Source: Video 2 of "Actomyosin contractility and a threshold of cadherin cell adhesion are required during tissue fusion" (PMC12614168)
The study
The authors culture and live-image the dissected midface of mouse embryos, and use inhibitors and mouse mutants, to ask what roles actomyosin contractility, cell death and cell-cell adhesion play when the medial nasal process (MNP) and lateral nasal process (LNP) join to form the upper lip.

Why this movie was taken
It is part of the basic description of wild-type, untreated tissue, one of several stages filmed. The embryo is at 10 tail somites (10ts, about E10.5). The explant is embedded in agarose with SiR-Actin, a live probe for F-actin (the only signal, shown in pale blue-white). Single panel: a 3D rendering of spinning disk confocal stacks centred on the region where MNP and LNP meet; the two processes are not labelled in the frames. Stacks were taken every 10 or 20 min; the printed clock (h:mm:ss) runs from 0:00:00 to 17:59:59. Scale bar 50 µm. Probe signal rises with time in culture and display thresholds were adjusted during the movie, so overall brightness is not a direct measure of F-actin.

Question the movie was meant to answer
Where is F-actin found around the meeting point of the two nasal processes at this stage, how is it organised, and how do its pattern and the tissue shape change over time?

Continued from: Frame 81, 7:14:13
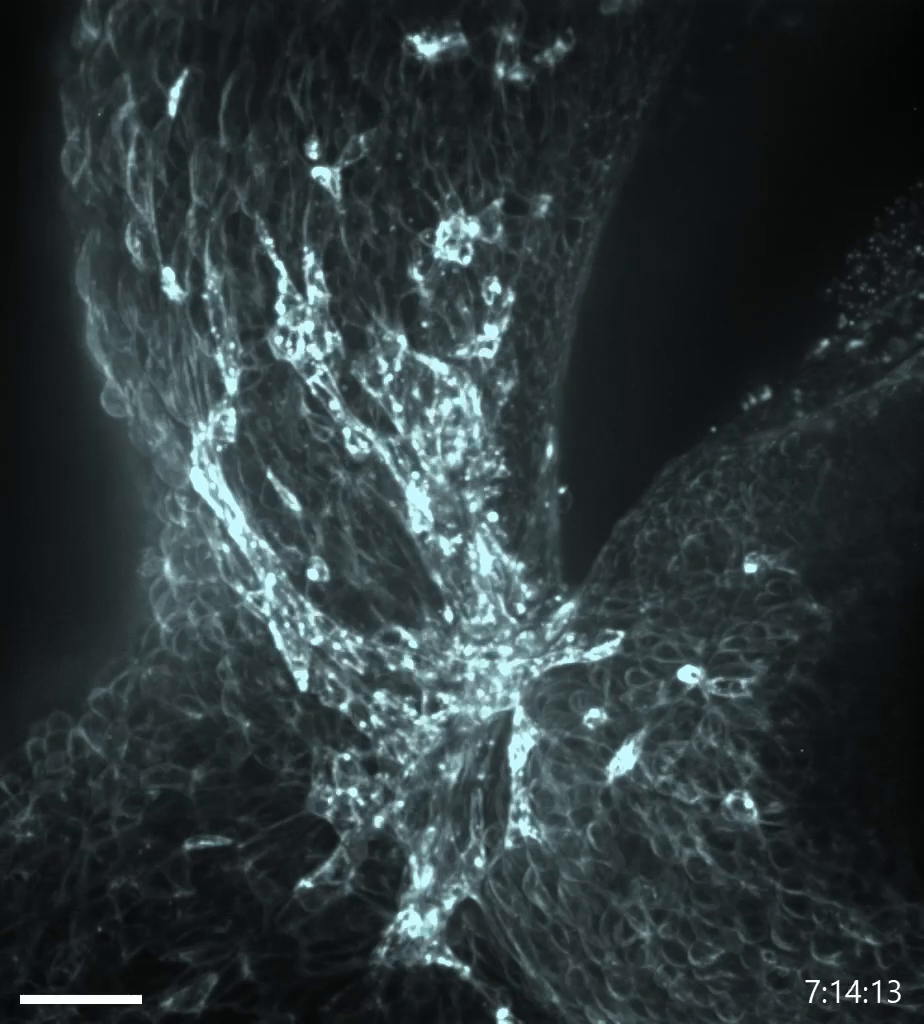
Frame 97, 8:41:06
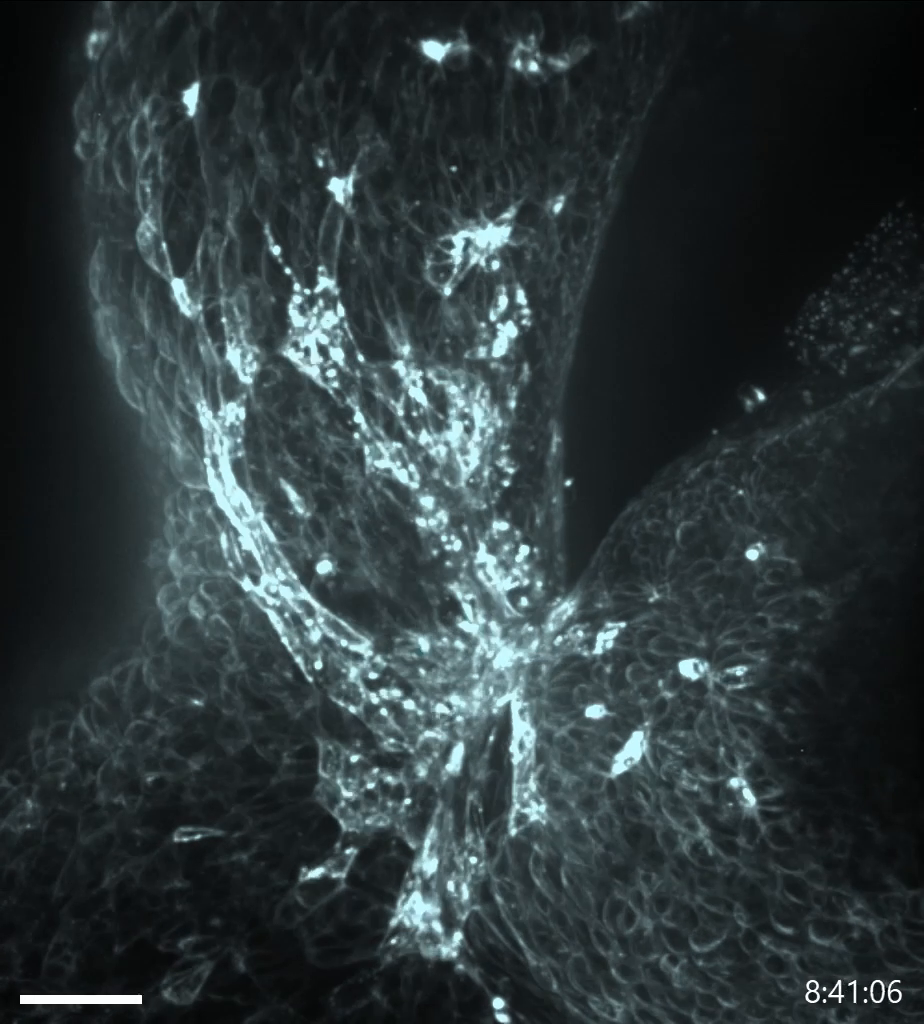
The two actin-rich files in the broader process now take different paths: the outer one consolidates while the inner one falls apart. The outer file's beaded stretches become smooth, near-parallel strands curving into the seam, and above it slender flank cells line up with it. This fits attached cells sharing tension, though no force is measured. The inner chain thins and beads, then splits into separate bodies mostly after about 8:24. Its cells are probably fragmenting, perhaps dying, so it may be losing some of its pull on the seam.

Convergence continues. The broader process still moves about 5-6 µm toward the junction, and rounded-process cells slide about 3-5 µm along the seam toward the gap while shifting only about 1 µm sideways, so cells on the two sides come roughly 7-9 µm nearer. The gap tip advances little.

On the rounded process, the spotted ring-shaped cell shrinks to a compact spike, and a bright arm reaching from the seam, the fork's lower prong, breaks into a detached, spotted fragment. Collapse or extrusion is likely. Higher on the broader process, a rounded cluster becomes spiky, perhaps pulled by its attached neighbours.

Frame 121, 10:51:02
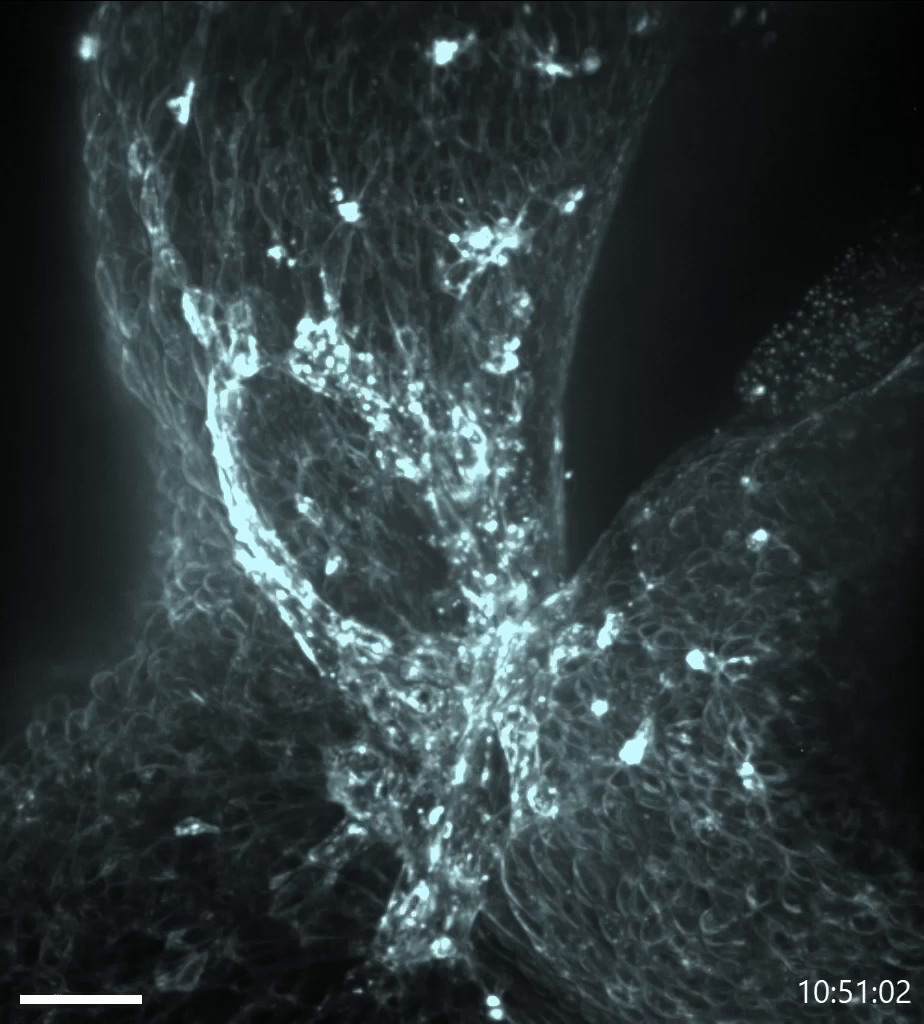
The outer file tightens from several separate strands into a compact, actin-rich cable, mostly after about 9:24, as its head joins the bright flank cells above. Now running in a smooth arc into the seam, it fits attached neighbours pooling tension, though crowding could also bundle them. Together with the inner chain and the seam, it frames an oval patch of actin-poor cells, which may bear less load or lie deeper.

The mesh of cells at the column's upper end disperses into separate bodies, mainly after about 9:24, so fragmentation, perhaps by death, is spreading. The cluster atop the inner chain is drawn into points toward both files until about 10:29, then rounds up. That suggests the chain still kept some attachments.

The seam's parallel strands now break into beads, and the dark slit beside them shortens. The processes still converge, but at less than half the earlier pace: cells on the two sides come only about 3-7 µm nearer in more than two hours. The gap tip creeps about 4 µm farther along both margins.

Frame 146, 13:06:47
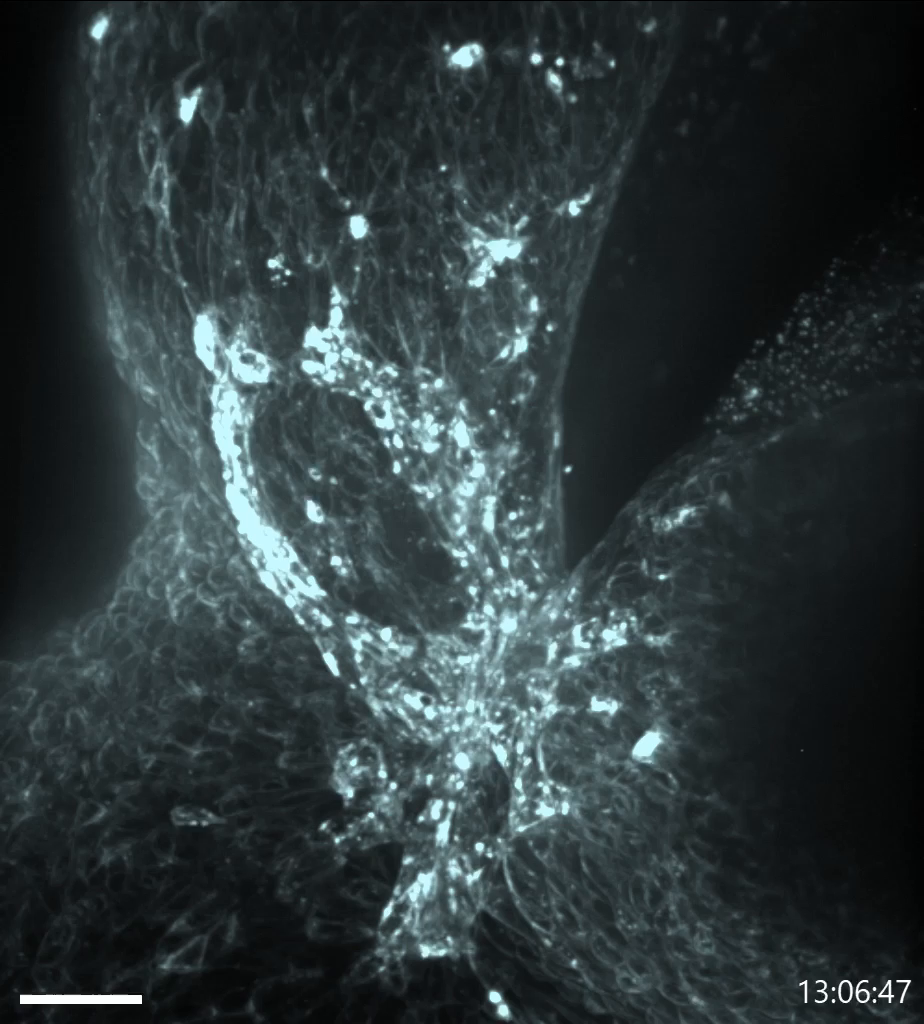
The outer cable is now thickening and starting to break up, much as the inner chain did, so its consolidation may have been a stage before fragmentation. From about 11:56 its lower half fills with bright bodies. The cells at its head round up, one into a clear ring by 12:45, and the actin-rich flank cells above dim. If these files carry tension, that link is weakening; blebbing or death is plausible.

The cable's head sinks roughly 8-10 µm toward its lower end, which barely moves. This fits shortening, although nearby flank tissue descends too.

The inner chain becomes a broad, granular band merging with the seam, and the ring-shaped cell within it breaks up after about 12:23. On the upper process, a spiky cell also fragments.

Convergence has now almost stopped: cells on the two sides come no more than about 2-5 µm nearer, and the gap tip holds. The outer rounded process dims abruptly by 11:56, probably through a depth or rendering change, so cells vanishing there cannot be counted as lost.

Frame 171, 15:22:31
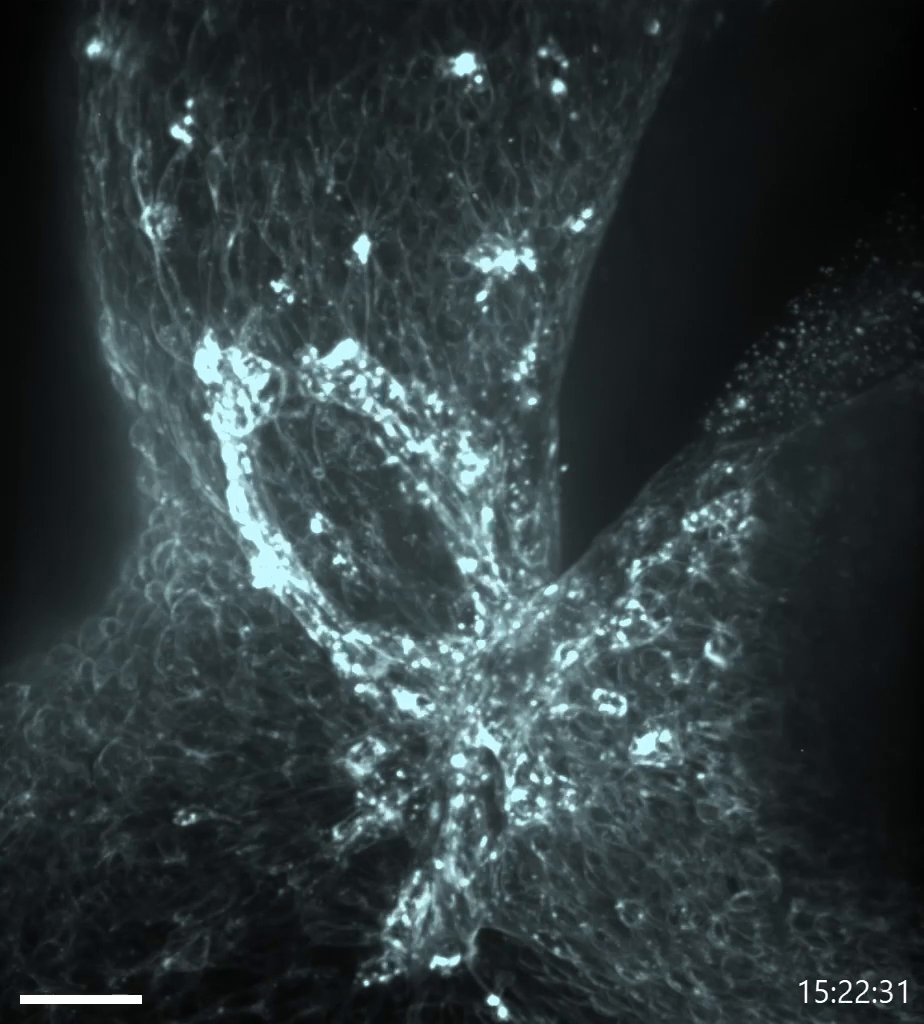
The upper broader process is moving down toward the seam again even as its actin-rich cells continue to fragment. Cells on its outer flank descend about 6-9 µm and tissue closer to the gap progressively less, while bright cells on the rounded process barely move. This graded movement compacts the broader process rather than bringing the two processes together, and fits shortening near the junction, though tilting or rotation could contribute. The gap tip does not zip farther.

In the outer cable, the ring-shaped cell becomes angular by about 14:39, then joins a foamy cluster at the head. Below, the cable gathers into clumps with beaded stretches between, probably because contracting or dying cells are collapsing together.

Breakdown reaches scattered cells too: a rod-like flank cell splits into bodies by about 14:17. On the rounded process, rounded bodies and ring-like cells form a band reaching from the seam along the gap's edge, clearest after about 14:39. This could reflect spreading stress or blebbing, although probe uptake and rendering may exaggerate it.

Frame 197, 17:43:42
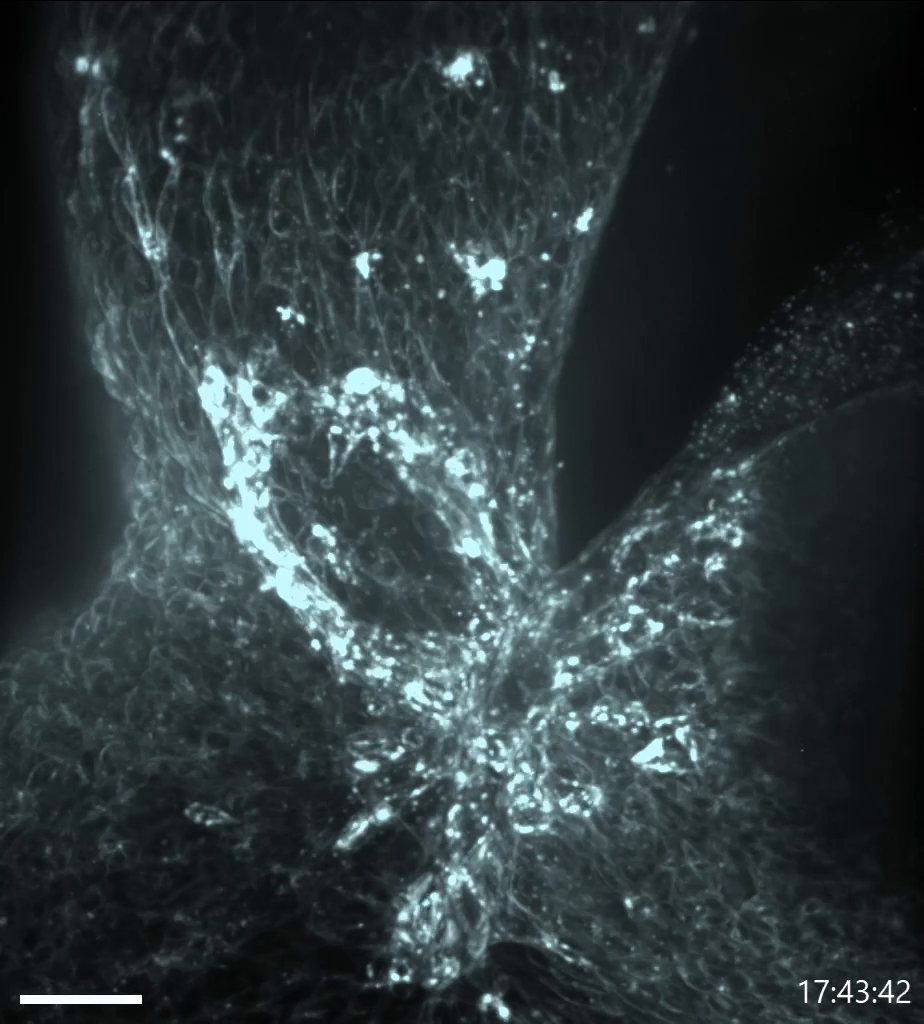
The broader process keeps compacting toward the junction, and its fragmenting files still seem to be held under load. The heads of both files descend about 11-13 µm and scattered cells above them about 6-9 µm, while the lower ends and gap tip barely move. The oval, actin-poor patch therefore shortens as the files around it thicken, which fits shortening near the seam, though tilting could contribute.

By about 17:21, the spotted ring-like flank cell has been drawn into a spindle, in line with strands leading to the outer cable. This weakens the earlier view that the link to the flank was failing. From about 16:11, slender actin-rich strands reach from the head of the inner chain into the patch and form a persistent V, perhaps the borders of a stretched cell.

Ring-like cells on the rounded process break into bodies arranged in rows that converge on the seam, and the tissue carrying them shifts about 4-5 µm away from it. The dark slit beside the lower seam is no longer visible; because the processes are not closing, bodies and strands have probably filled it. Neither zippering nor completed fusion is shown.

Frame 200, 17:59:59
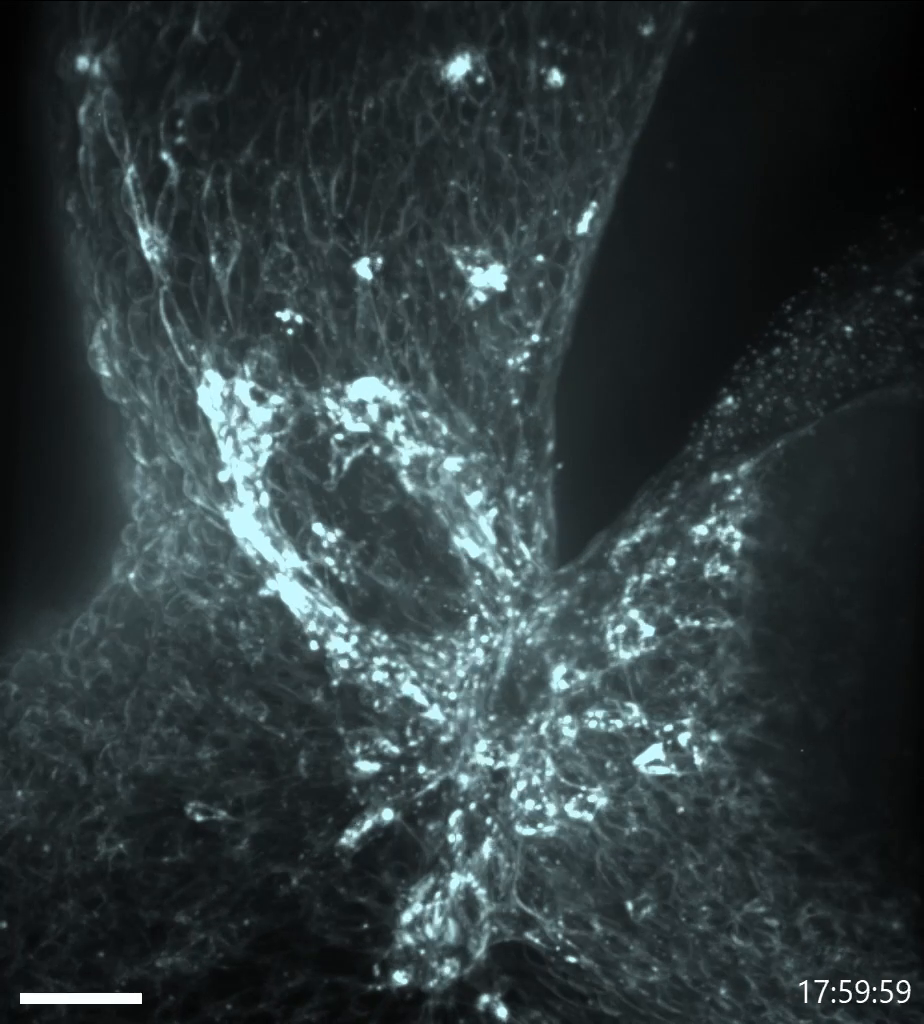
The two processes stay joined through the end of the recording while their actin-rich cells keep remodelling, mostly at about 17:54. The V at the head of the inner chain shortens and folds toward the bright cells above; a stretched cell retracting or losing an attachment is plausible. The chain's head shifts about 4-5 µm, but the outer cable's head and the gap tip barely move, so further convergence cannot be claimed from this short interval.

On the rounded process, bodies that lay in a row now outline a ring about 20 µm across. Some bodies may therefore mark the edge of a blebbing cell or cluster rather than loose debris. Fine parallel strands persist along the seam beneath the gap, indicating that attached, aligned cells remain amid fragmentation. The movie ends with the gap still open above the stretch that closed in the first hours, and shows neither seam removal nor mesenchymal continuity.

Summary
The nasal processes are mesenchymal outgrowths wrapped in epithelium that must adhere and then remove their seam. Here they were already partly joined at 0:00, with F-actin concentrated in parallel strands along the seam, a column of round bodies on the broader process and a forked structure on the rounded process's free margin. From about 0:43 to 5:52 the gap closed from its corner: the broader margin came over the fork and the tip climbed roughly 40-50 µm along the rounded margin, then only about 10 µm more by 10:51. As whole tissues the processes did not converge at first; the rounded one slipped along the seam. From about 3:53 cells on the two sides approached by some 30-40 µm, slowing after 8:41 and nearly stopping by 13:07. Meanwhile cells of the broader process formed actin-rich files pointing at the seam by 3:15. The column and inner file were fragmenting by 5:52; the outer file became a compact cable by 10:51 and was breaking up by 13:07. Later movement compacted the broader process around an actin-poor patch without bringing the processes closer. Attached cells probably share tension while some contract, bleb or die, but neither force nor death was measured.

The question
The movie largely answers it. Location is clear: F-actin is enriched at the meeting point from 0:00, and also in files across the broader process (3:15, 5:52). Its organisation is clear in outline: polygonal cortices away from the junction, with aligned strands, multicellular files, a forked margin structure and clusters of round bodies near it. Over time, strands and files give way to granular, fragmented bands (13:07, 17:59). Shape changes in three overlapping phases: partial zippering at the gap corner, convergence of the two processes, then compaction within the broader one. Overlap or tilt in the projection could exaggerate each. Changes in overall actin amount cannot be judged, because probe uptake and display vary. The frames do not show completed fusion.

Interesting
1. The gap corner zips before the processes converge, and nearly stops after passing the fork. Perhaps actin-rich margin cells draw the corner closed, or the broader margin simply folds over them. In the authors' DMSO-treated 9ts film a similar actin-rich V also closes into a seam. The advance is clear, its mechanism uncertain. Inspect optical sections for contact versus overlap, and cut the fork with a laser.

2. Files consolidate, then fragment, while the tissue under them shortens. Sustained contraction may precede blebbing or extrusion, or culture stress may cause both. Round bodies are also present in the first frames of the untreated 6ts film and of both the DMSO and blebbistatin 9ts films, so late culture stress alone does not explain them. In the secondary palate, actomyosin contractility drives both convergence and cell extrusion (PMC4388528). The sequence is clear in the outer file; its cause is uncertain. Combine a live caspase reporter with laser cuts, and compare blebbistatin-treated, low-light and freshly fixed tissue.

3. Thick files surround an actin-poor oval patch from about 10:51. Its cells may bear less load, differ in identity or lie deeper. The pattern is clear, its meaning very uncertain. Inspect optical sections, stain for phospho-myosin, E-cadherin and epithelial markers, and measure recoil inside the patch and in the files.

